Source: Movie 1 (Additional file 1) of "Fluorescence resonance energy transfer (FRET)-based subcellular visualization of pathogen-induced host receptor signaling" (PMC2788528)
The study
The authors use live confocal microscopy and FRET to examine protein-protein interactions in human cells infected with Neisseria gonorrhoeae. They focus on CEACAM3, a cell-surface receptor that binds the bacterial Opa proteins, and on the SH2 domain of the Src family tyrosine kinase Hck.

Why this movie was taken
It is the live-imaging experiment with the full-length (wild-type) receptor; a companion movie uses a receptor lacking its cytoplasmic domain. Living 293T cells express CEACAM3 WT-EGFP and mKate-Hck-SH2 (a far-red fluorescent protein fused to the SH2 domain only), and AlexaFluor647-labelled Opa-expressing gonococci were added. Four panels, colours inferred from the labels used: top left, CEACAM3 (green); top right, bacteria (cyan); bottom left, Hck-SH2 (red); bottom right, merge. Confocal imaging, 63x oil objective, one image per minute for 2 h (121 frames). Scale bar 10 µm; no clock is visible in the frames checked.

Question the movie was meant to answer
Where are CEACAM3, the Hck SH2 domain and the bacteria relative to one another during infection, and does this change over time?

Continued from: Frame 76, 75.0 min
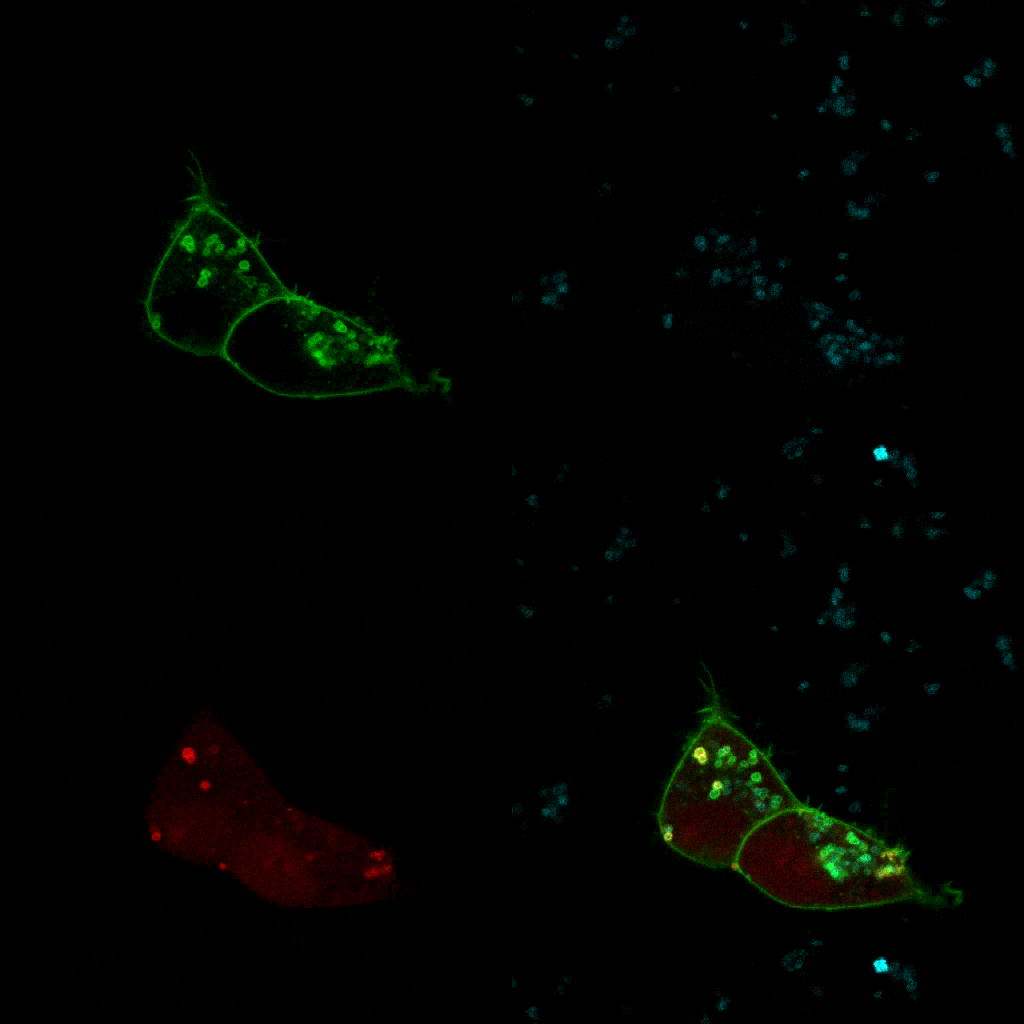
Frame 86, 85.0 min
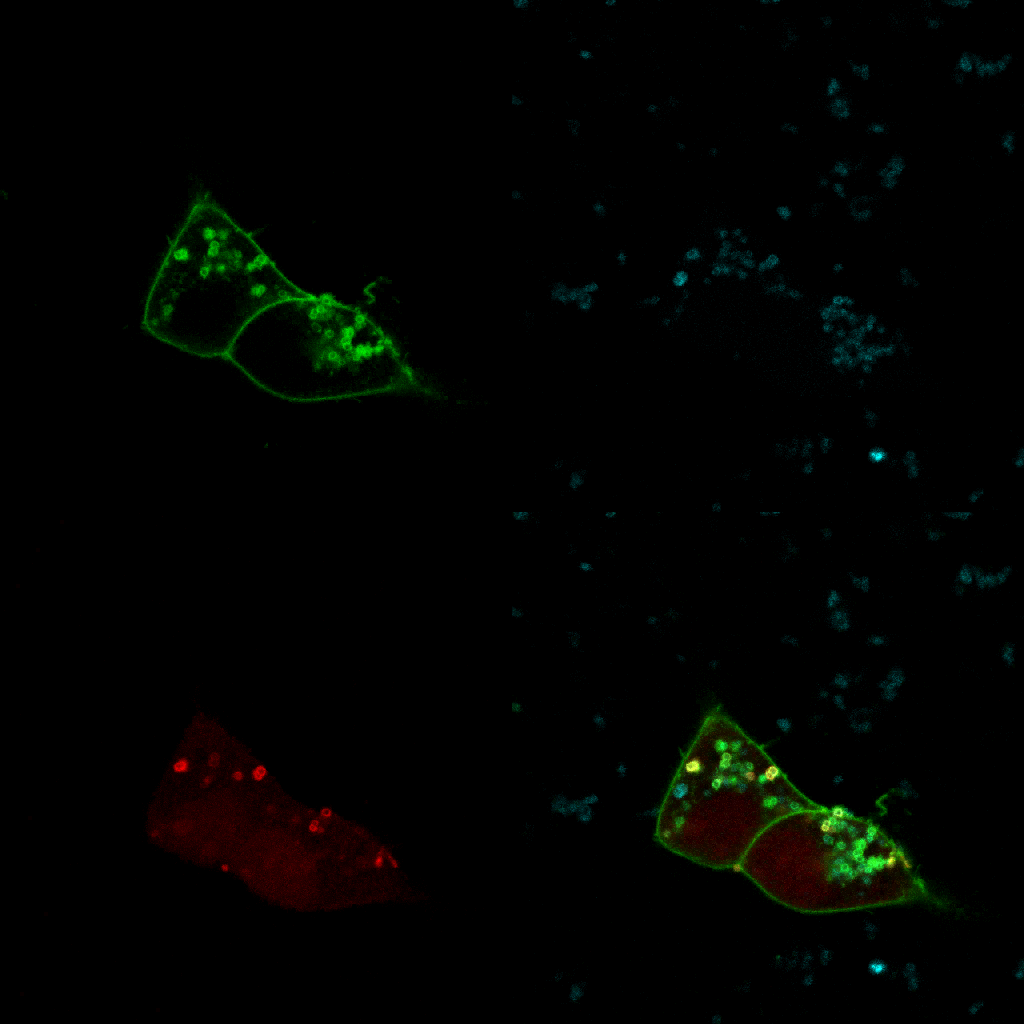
Docking shifts to the cells' sides while older sites switch off. On the upper cell's junction-facing side, Hck-SH2 appears by 78 min, and one ring is bright there from 79 to 85. The lower cell's edge beside the junction also turns positive around 78-80 min and carries two bright rings at 85. Its tip cluster falls to a few positive bacteria, while CEACAM3 rings remain packed beside the nucleus.

The upper cell's base carries two bright sites at 80-81 min, which largely lose the probe by 84-85 while keeping some receptor. Its deep ring, positive since about 52 min, fades over 80-83 min with CEACAM3 still around it: if it is one bacterium, docking there lasted nearly half an hour. A ring on the side opposite the junction stays positive throughout. Nearby sites thus still differ in duration, probably through local kinase-phosphatase balance.

Two sites break the usual pattern. The small SH2 spot where the cells' outer edges meet, present with dips since about 41 min, still has no clear bacterium, so it may reflect an out-of-plane contact or another phosphotyrosine protein. A bacterium inside the upper cell's outline again lacks a clear CEACAM3 ring and SH2; it may lie above or below the cell, or in a receptor-poor compartment.

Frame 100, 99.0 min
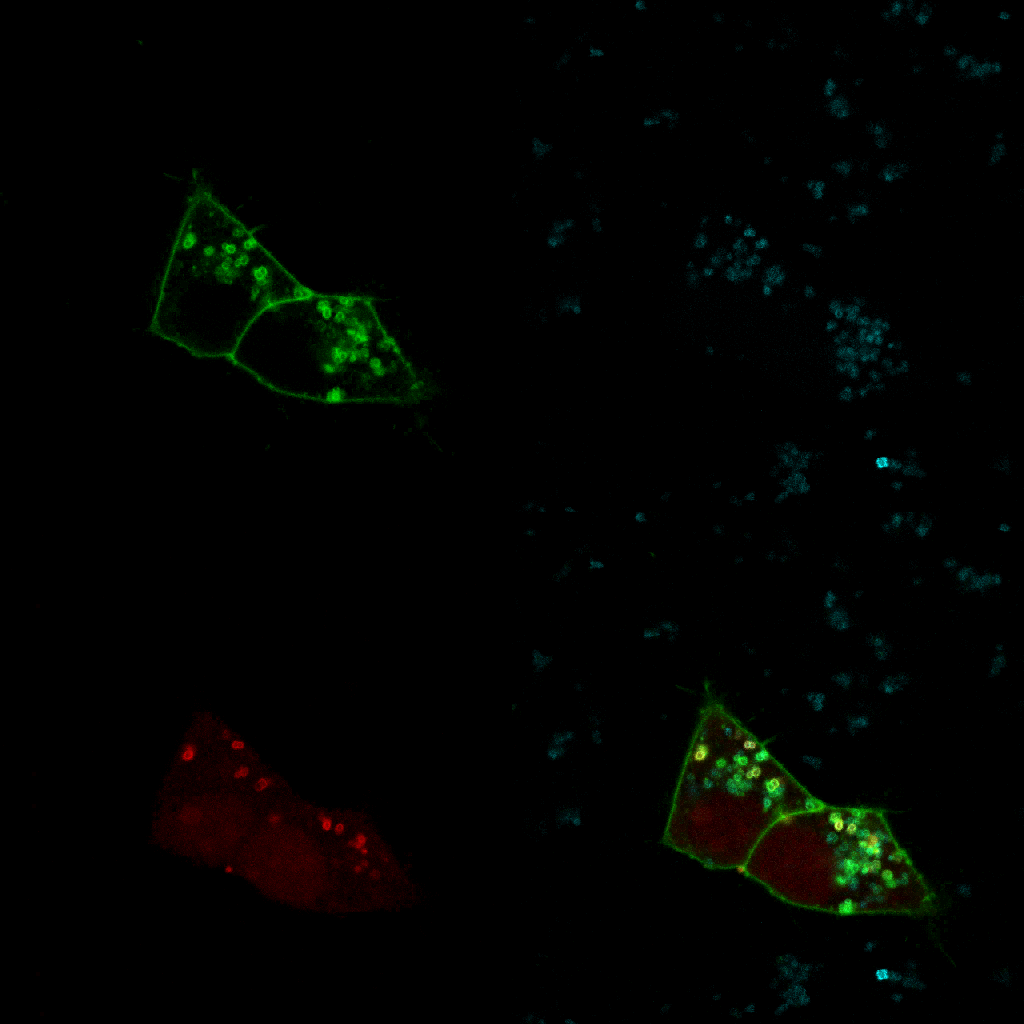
The lower cell runs a complete capture cycle on the long edge beside its nucleus, which had been quiet. CEACAM3 thickens there at 87 min with Hck-SH2 already building, the probe is strong from 88 to 92 min, and by 93 most of it has gone while the receptor stays dense; at 99 min a bacterium and CEACAM3 remain almost without probe. Strong docking here thus lasts about five minutes. Its tip signals at 90 min and is also silent by 99 min, while rings inside the outer edge near the junction become SH2-positive.

In the upper cell, the site opposite the junction stays bright throughout. If the same bacteria are involved, the receptor tail stays phosphorylated far longer here than at the lower cell's edge, or is repeatedly rephosphorylated.

The receptor-free bacterium in the upper cell's outline shifts, dims and reappears, then is absent at 99 min; this favours one lying above or below the cell rather than a receptor-poor compartment. The SH2 spot where the outer edges meet nearly vanishes at 91 min and returns, still without a clear bacterium, so it is probably another phosphotyrosine site, perhaps an adhesion.

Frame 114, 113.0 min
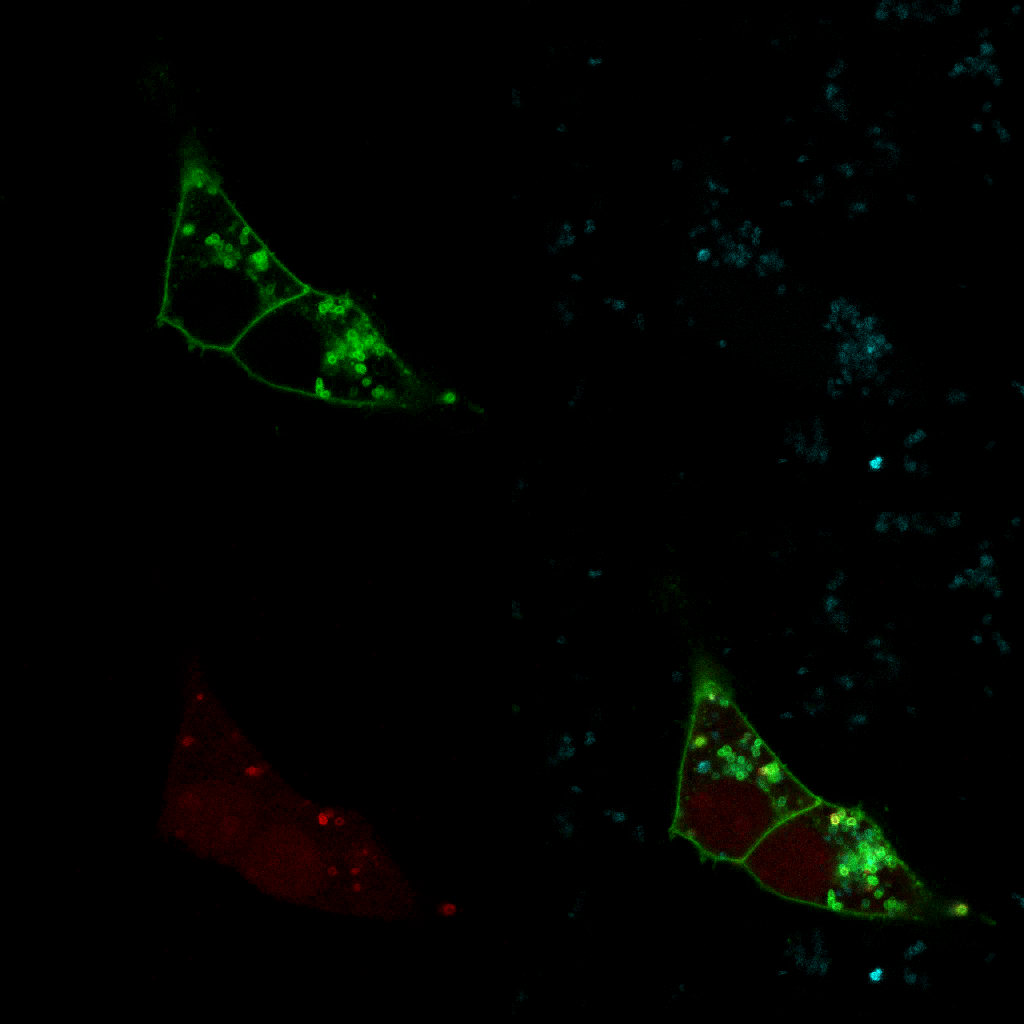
Most older compartments have gone quiet, while fresh capture continues on the protrusions. A CEACAM3 ring with Hck-SH2 lies just beyond the lower cell's tip at 103 min; an SH2-positive bacterium is at the tip at 105 and inside it, brightly positive, at 106-107, perhaps the same one drawn in. It dims from 108 min and is weak by 111. At 112 min a gonococcus out on the protrusion carries CEACAM3 with little SH2, and at 113 strong SH2, so kinase activity reaches into the thin protrusion and docking need not await entry into the cell body. The upper cell's extending, receptor-rich tip gains only a small SH2 spot.

Duration still varies by site. A ring inside the lower cell's outer edge near the junction remains positive throughout, while the site on its long edge keeps receptor without regaining the probe. Given the compartment that brightened beside the nucleus after 53 min, such silence is probably usual but not obligatory. The upper cell's long-lived site opposite the junction weakens, losing the probe while its CEACAM3 stays.

A bacterium without receptor is back within the upper cell's outline from 100 min, again probably above or below it. The SH2 spot where the outer edges meet falls from 108 min to near background at 112-113, just as a gonococcus comes to lie beside it, so it does not behave like a capture site, and its accumulation is reversible unless it left the focal plane.

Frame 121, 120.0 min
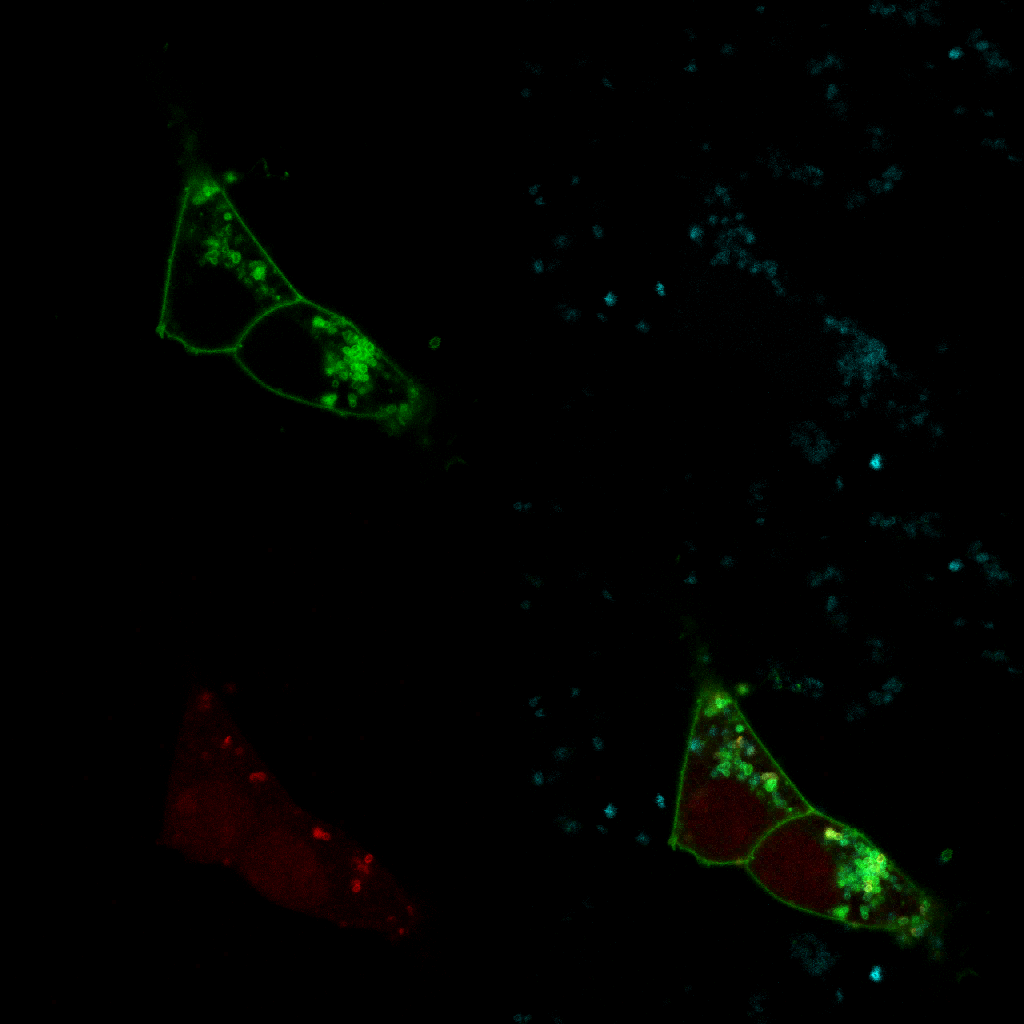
The lower cell draws its captured gonococcus back as the long protrusion shortens into a blunt, CEACAM3-rich tip. Hck-SH2 marks this site brightly through 115 min, then weakens from 116 as the tip nears the cell body. A second gonococcus is captured beside it: bacteria arrive at 115 min, CEACAM3 is on one by 116, and SH2 strengthens there by 117 and is still present as small spots at 120. Actin probably drives the retraction, but actin is not labelled here.

In the packed mass beside the nucleus, one ring at the outer side becomes strongly SH2-positive at 119 min and a second, deeper one at 120. They may be recent captures entering from another plane, though rephosphorylation of older compartments is possible, as at 53-56 min. The ring near the junction remains positive. In the upper cell, one edge site goes silent by about 116 min while another ring gains the probe. The spot where the outer edges meet brightens again at 117-118 min and is faint by 120, so it fluctuates.

After two hours, most internal bacteria retain CEACAM3 without SH2, while a few sites still signal: receptor association is durable, but SH2 docking is local and usually transient.

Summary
CEACAM3 is known to bind gonococcal Opa proteins and, once clustered, to be tyrosine-phosphorylated by Src family kinases, creating docking sites for SH2 domains (PMC7026191). Infection is already under way at 0 min: CEACAM3 rings several bacteria, but Hck-SH2 concentrates at only a few sites. The cells then capture gonococci in waves, mostly at their protrusive tips (1-5, 18-30, 54-56, 64-67 and 112-117 min) but also along their sides and base (31-34, 51-54, 69-81 and 87-92 min). Receptor gathers first, and SH2 docking typically follows within one to two minutes. Many sites lose the probe within minutes while keeping CEACAM3, probably because phosphatases act on the receptor tail; others stay positive for ten minutes or more, and one deep ring in the upper cell for nearly half an hour. Docking falls by 45 min and resumes with new contacts, so capture rather than probe supply probably limits it; the diffuse probe declines only slowly, by about 30% over two hours. By 120 min, receptor-coated bacteria are packed beside the lower cell's nucleus and gathered above the upper cell's, most without SH2, while a few sites still signal.

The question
The movie answers the location and timing parts clearly. CEACAM3 lines the plasma membrane and encircles captured bacteria throughout; Hck-SH2 is mostly diffuse and concentrates at a changing subset of those bacteria. The 0 min frame shows this selectivity, 45 min a lull, 67 min strong docking at the lower cell's tip, and 99 and 120 min many receptor rings without the probe.

It answers only partly why this happens. In the companion movie, receptor lacking its cytoplasmic domain still collects around bacteria, but SH2 stays diffuse: about 1% of receptor-associated bacterial spots show clear enrichment there, against about 37% here (pooled over frames, so not independent). Recruitment therefore needs the receptor tail. Co-localization still shows neither direct binding nor phosphorylation, and one optical section cannot prove enclosure. Only two cells are followed, and bacterial identities between frames are sometimes uncertain.

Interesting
1. Neighbouring sites lose Hck-SH2 at different rates: strong docking lasts about five minutes at the lower cell's long edge (88-92 min), but from 52 to 79 min at a deep upper-cell ring, which for part of that time travels beside one with almost no probe. A ring beside the lower cell's nucleus even gains SH2 at 53-56 min. Local phosphatase recruitment, incomplete closure or repeated phosphorylation could explain this. I am confident of the variation, less so of durations at single sites or of true regain. Test: 3D tracking with an inside/outside bacterial stain, with and without phosphatase inhibition.

2. An SH2 spot appears at 41-42 min where the two cells' outer edges meet and fluctuates to the end, with no clear bacterium in it (bright at 99 min, near background at 112-113, back at 117). It could mark an adhesion with other phosphotyrosine proteins. Confidence is high for the spot and low for its identity. Test: uninfected cells, an SH2 mutant that cannot bind phosphotyrosine, and paxillin co-labelling.

3. Captured bacteria pack beside the nucleus yet retain CEACAM3, although 293T cells are not professional phagocytes. Inward transport may outpace receptor retrieval or degradation. Confidence is high for packing and moderate for transport, since nuclear and shape changes could contribute. Test: dynein or microtubule inhibition, with LAMP1 and pH reporters.

